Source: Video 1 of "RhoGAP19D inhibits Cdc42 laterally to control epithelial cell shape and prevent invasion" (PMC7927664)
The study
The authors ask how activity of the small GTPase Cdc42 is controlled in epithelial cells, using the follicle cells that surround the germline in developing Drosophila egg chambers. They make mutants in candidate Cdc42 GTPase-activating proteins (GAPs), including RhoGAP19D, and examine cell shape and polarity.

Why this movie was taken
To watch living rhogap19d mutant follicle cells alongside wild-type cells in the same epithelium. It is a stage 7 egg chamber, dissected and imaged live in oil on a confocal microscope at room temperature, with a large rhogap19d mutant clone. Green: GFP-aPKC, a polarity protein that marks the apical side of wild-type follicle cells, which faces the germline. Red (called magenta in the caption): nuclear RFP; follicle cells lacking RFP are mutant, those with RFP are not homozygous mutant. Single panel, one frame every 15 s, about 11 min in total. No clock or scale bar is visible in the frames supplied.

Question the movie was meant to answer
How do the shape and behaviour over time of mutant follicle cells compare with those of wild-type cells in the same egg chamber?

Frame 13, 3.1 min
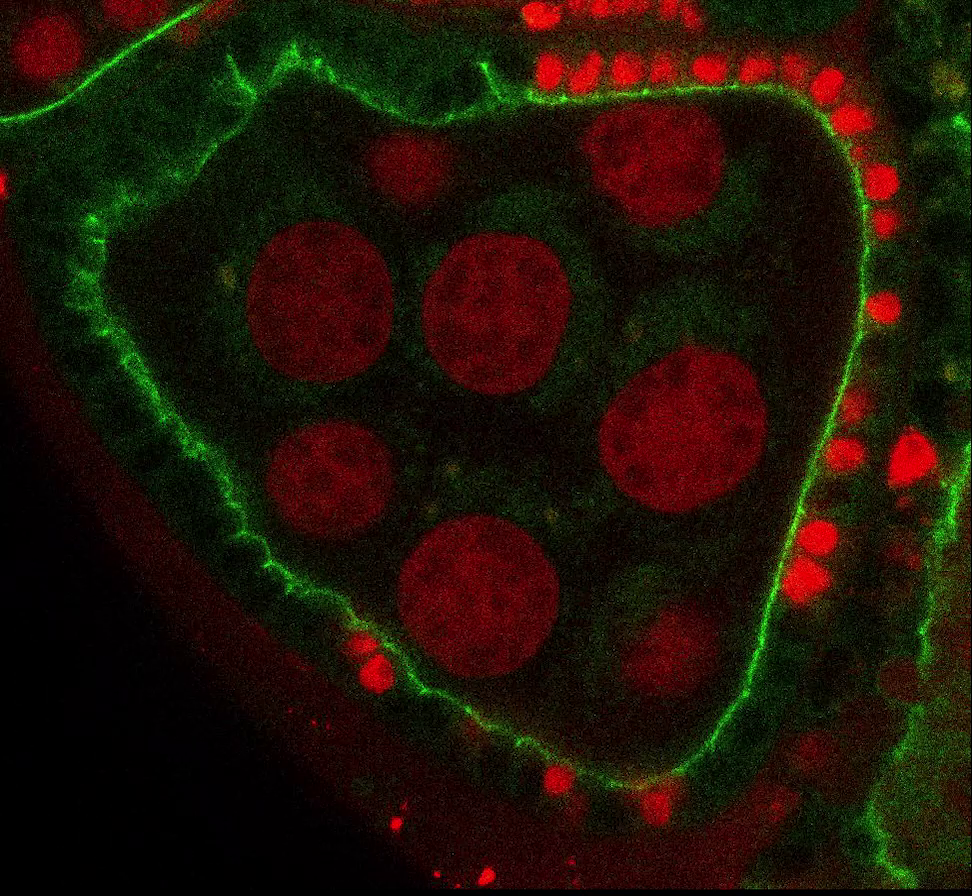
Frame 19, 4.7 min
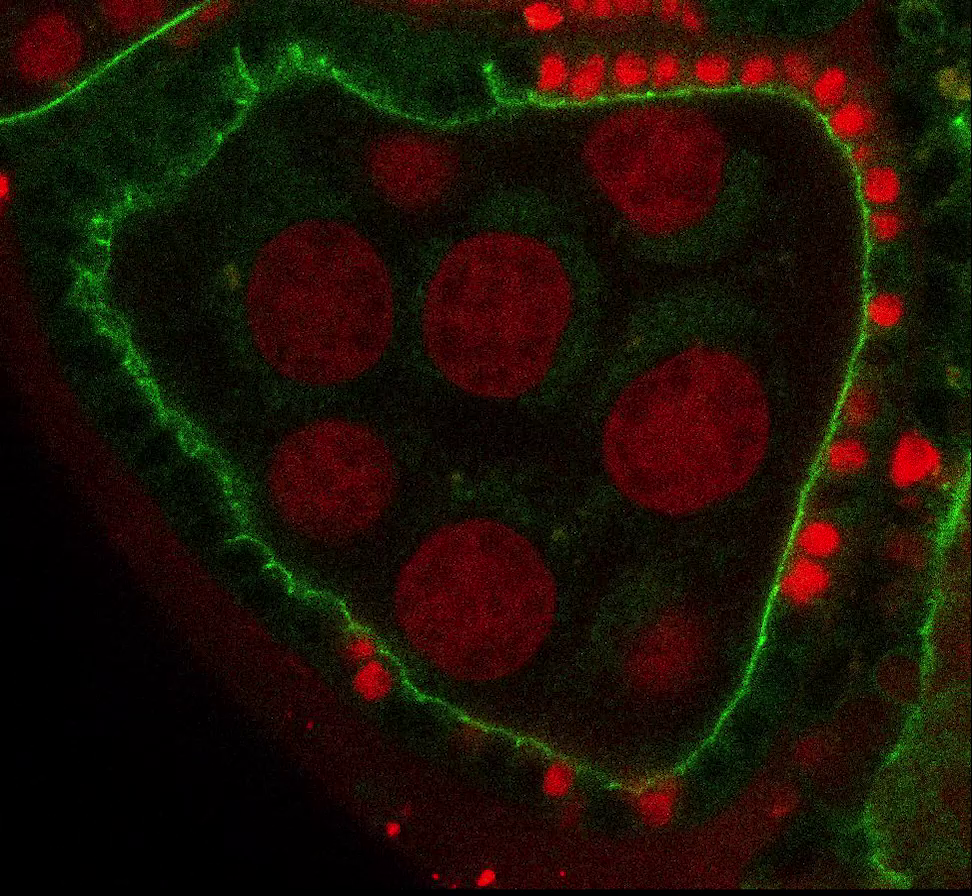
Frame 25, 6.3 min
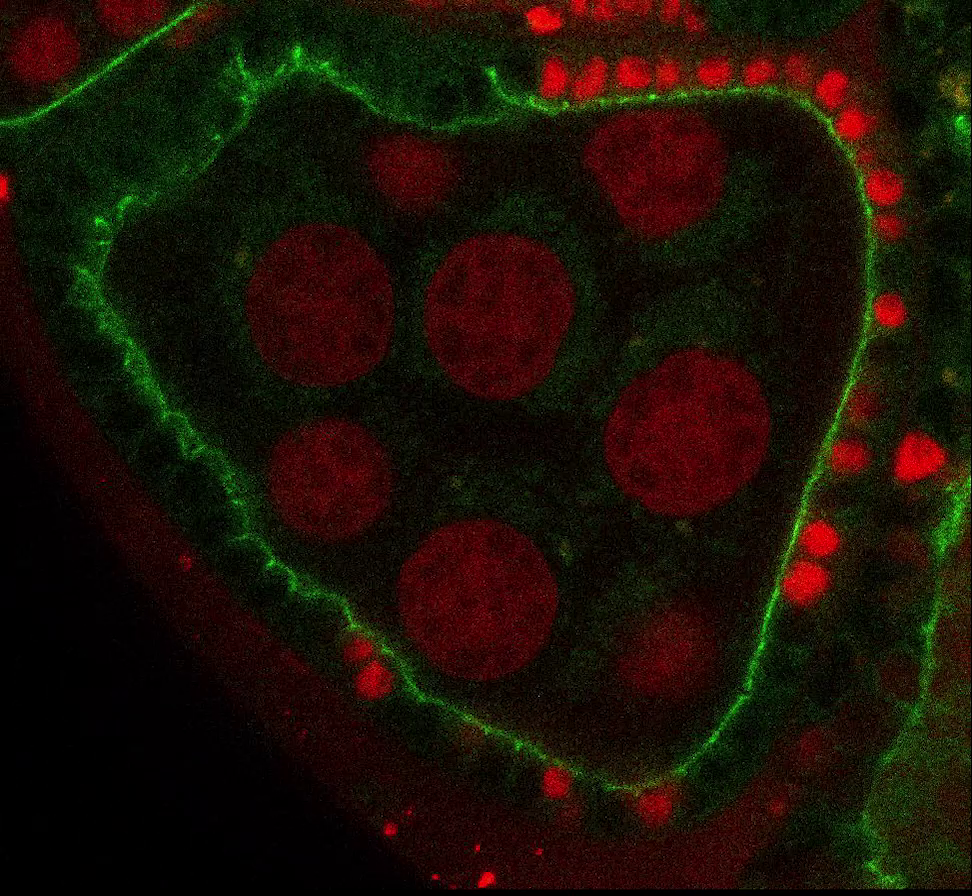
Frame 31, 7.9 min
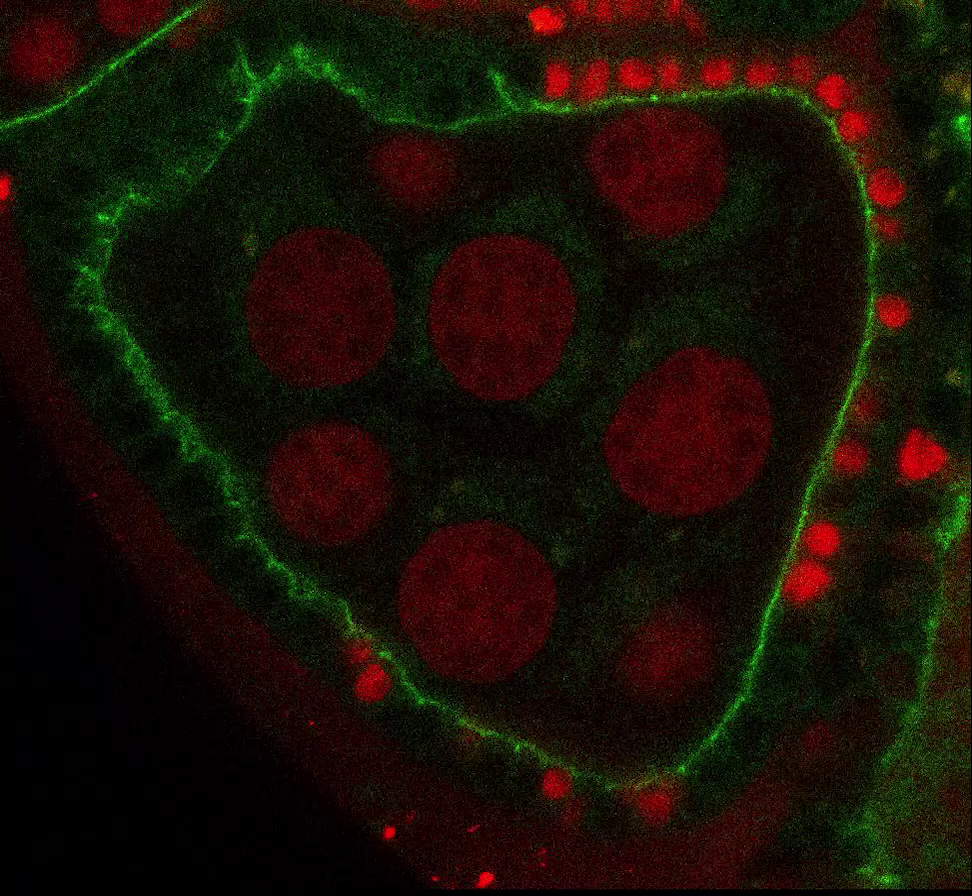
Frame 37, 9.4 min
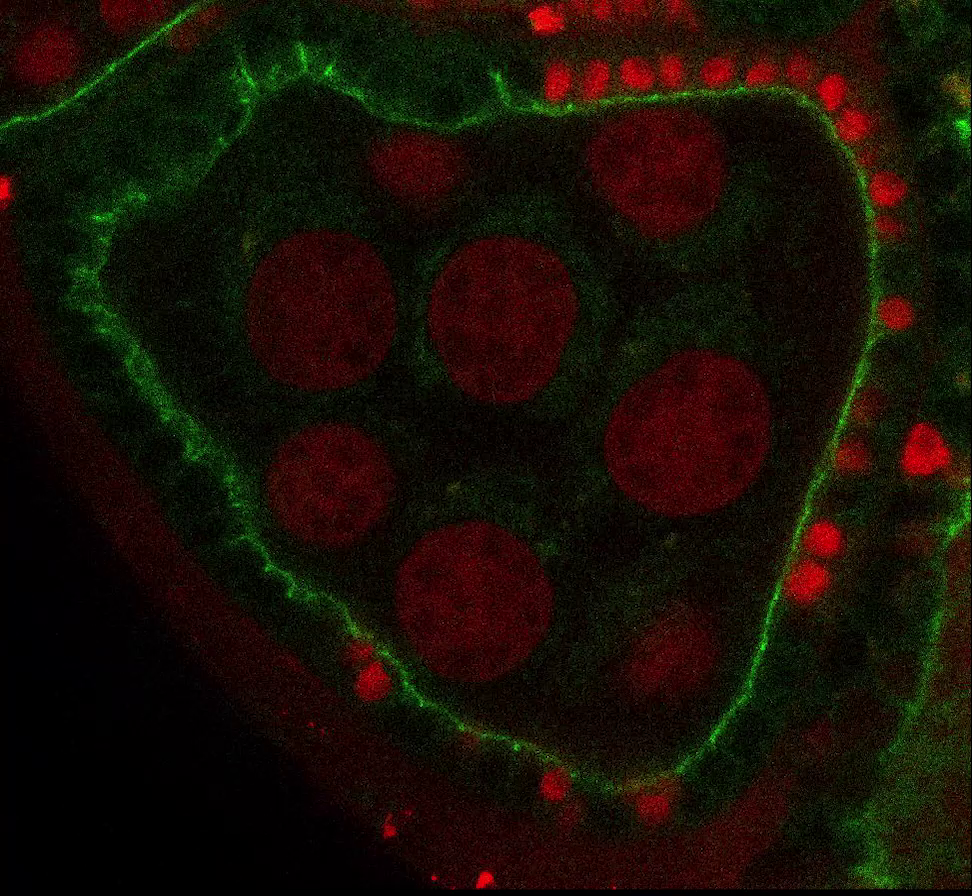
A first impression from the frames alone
Outward aPKC spikes emerge at roughly cell spacing and, once formed, persist. Seen: one short outward aPKC peak thickens (about 3.1 min), narrows to a knob on a stalk, then becomes a spike (from about 8.4 min). A second, shorter spike forms beside it about two thirds of a control-cell width away (about 9.4 min), and both last to the end. RFP-positive cells make none. Inference: mutant junctions are probably drawn basally along lateral boundaries while the apical faces between them dome. That fits lateral shortening or tension better than repeated apical pulsing, because the creases mostly ratchet. Established: a lateral GAP would be expected to limit active Cdc42 there, and Cdc42 effectors can activate myosin. Neither activity is labelled.

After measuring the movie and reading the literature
Creases between bulging mutant cells persist
In the mutant patch, two outward spikes of the apical marker are most likely the grooves where neighbouring bulging cells meet; both were already visible at the start and became more prominent over 11 minutes, while most other mutant grooves hardly changed in depth.

Cells lacking RhoGAP19D push dome-shaped apical faces into the germline. The first reader saw aPKC spikes pointing outward on a crest of the clone and proposed that they form, persist and ratchet because junctions are drawn basally.

The decisive tests, a z-stack and a force or myosin readout, are not available, so cause is untested. The ratchet as a general rule fails: of 22 tracked mutant ridges, 8 rise, 4 fall and 10 change by 3 px or less, and the left cleft breaks up.

The spikes themselves are real. A is a narrow peak and B a bright spot in frame 1, so neither is born at the stated times; both become sharper and last to the end. They are probably creases between cells. Along the left clone one crease lies between neighbouring nuclear shadows in 16/17, 14/16 and 11/15 gaps at start, middle and end, and shadows flank A and B. The RFP-positive row has short bumps at its junctions and no long spike.

Prominence grows: the face between A and B recedes from tip A (26 to 45 px) and from tip B (15 to 22 px) with little reversal. These two series share that face, so they are not independent. Against its left face A goes 41, 37, 44 px, and against the border at its own column A gains 4 px and B loses about 3. Relative to the nearest nurse nucleus, tip A moves 12 px basally and tip B about 1, while the middle and right faces move 7 and 13 px toward the germline. Doming of faces therefore accounts for B, and basal movement contributes to A; lateral pull alone does not fit both.

A change of section remains possible. In the first half, A deepens 6.5 px without darkening of the adjacent nucleus; in the second, deepening and darkening go together. The crest also changes more than the control row.

The source paper supplies the biology: aPKC over domes (Fig. 4C), this movie (Fig. 5A), lateral myosin and Gek (Fig. 5D-F), up-and-down motion, and fewer invasions with less gek or aPKC (Fig. 6). In the review history a referee proposed that lateral contraction inflates the apical side; the authors answered that contractions are transient whereas domes persist. Wing-disc folding already joins lateral tension to pulsed and net shortening.

What is left is the time course of two adjacent creases in one section of one egg chamber: a small detail of a described phenotype.

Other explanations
1. Section change or tilt at a bent crest. For: in frames 22-43 the nucleus beside A darkens by 0.09 as A deepens by 9 px (rho -0.71); crest similarity over 38 frames is 0.61 against 0.90 in the control row; some nurse nuclear areas change by up to 19%. Against: in frames 1-21 A deepens by 6.5 px and B by 3.8 px with no darkening (+0.03), and after removing trends depth and darkness are unrelated (rho 0.01 for A, 0.29 for B, p 0.06). This test is weak, since a section can move without changing nuclear contrast. Main cause about 0.35.
2. Lateral tension alone pulls junctions basally. For: tip A moves basally 12 px; lateral myosin foci in Fig. 5D. Against: tip B moves about 1 px; the authors argue domes do not come from transient lateral contraction. Sole cause about 0.15.
3. Repeated apical pulsing. Against: largest setback in A and B depth is 1.4 and 2.2 px. For: the left face goes down and back and A-to-left-face depth is 41, 37, 44 px. Cannot be dismissed for the clone as a whole; about 0.1 for A and B.
4. Noise, bleaching or splicing: about 0.02.

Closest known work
Nearest: PMC7927664 (opened, source) - same mutant, domes, lateral contractility and movie; left over is only the time course of two neighbouring creases. PMC6218478 (opened): wing-disc H/P fold, lateral F-actin and tension with pulsatile height shortening and net shortening, tested with laser cuts; different tissue and normal development. PMC13015541 (opened): C. elegans pac-1; lgl-1, wider aPKC domain and dome-shaped cells; no crease dynamics in passages read. PMC2652452 (opened): sds22 mutant follicle cells shortened apico-basally, phosphorylated myosin light chain raised and spread basally; no creases in passages read. PMC7403717 and PMC5589913 (abstracts only): ratcheted constriction or junction shortening, other geometry.

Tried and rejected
Duplicated frames or splicing: none found. Bleaching as the cause of growth: heights normalised to the control apical line; control heights changed by only about 1-2 px. General ratchet: rejected, 8 of 22 rise and 4 of 22 fall. Independent deepening of A and B: withdrawn, both depths use the same middle face. RFP-nucleus area as a focus check: not used, because nuclei start near saturation and bleach. Window correlation as proof of persistence: random mutant windows reach 0.77-0.89 at the 95th percentile, so long-lag mutant values are not distinctive.

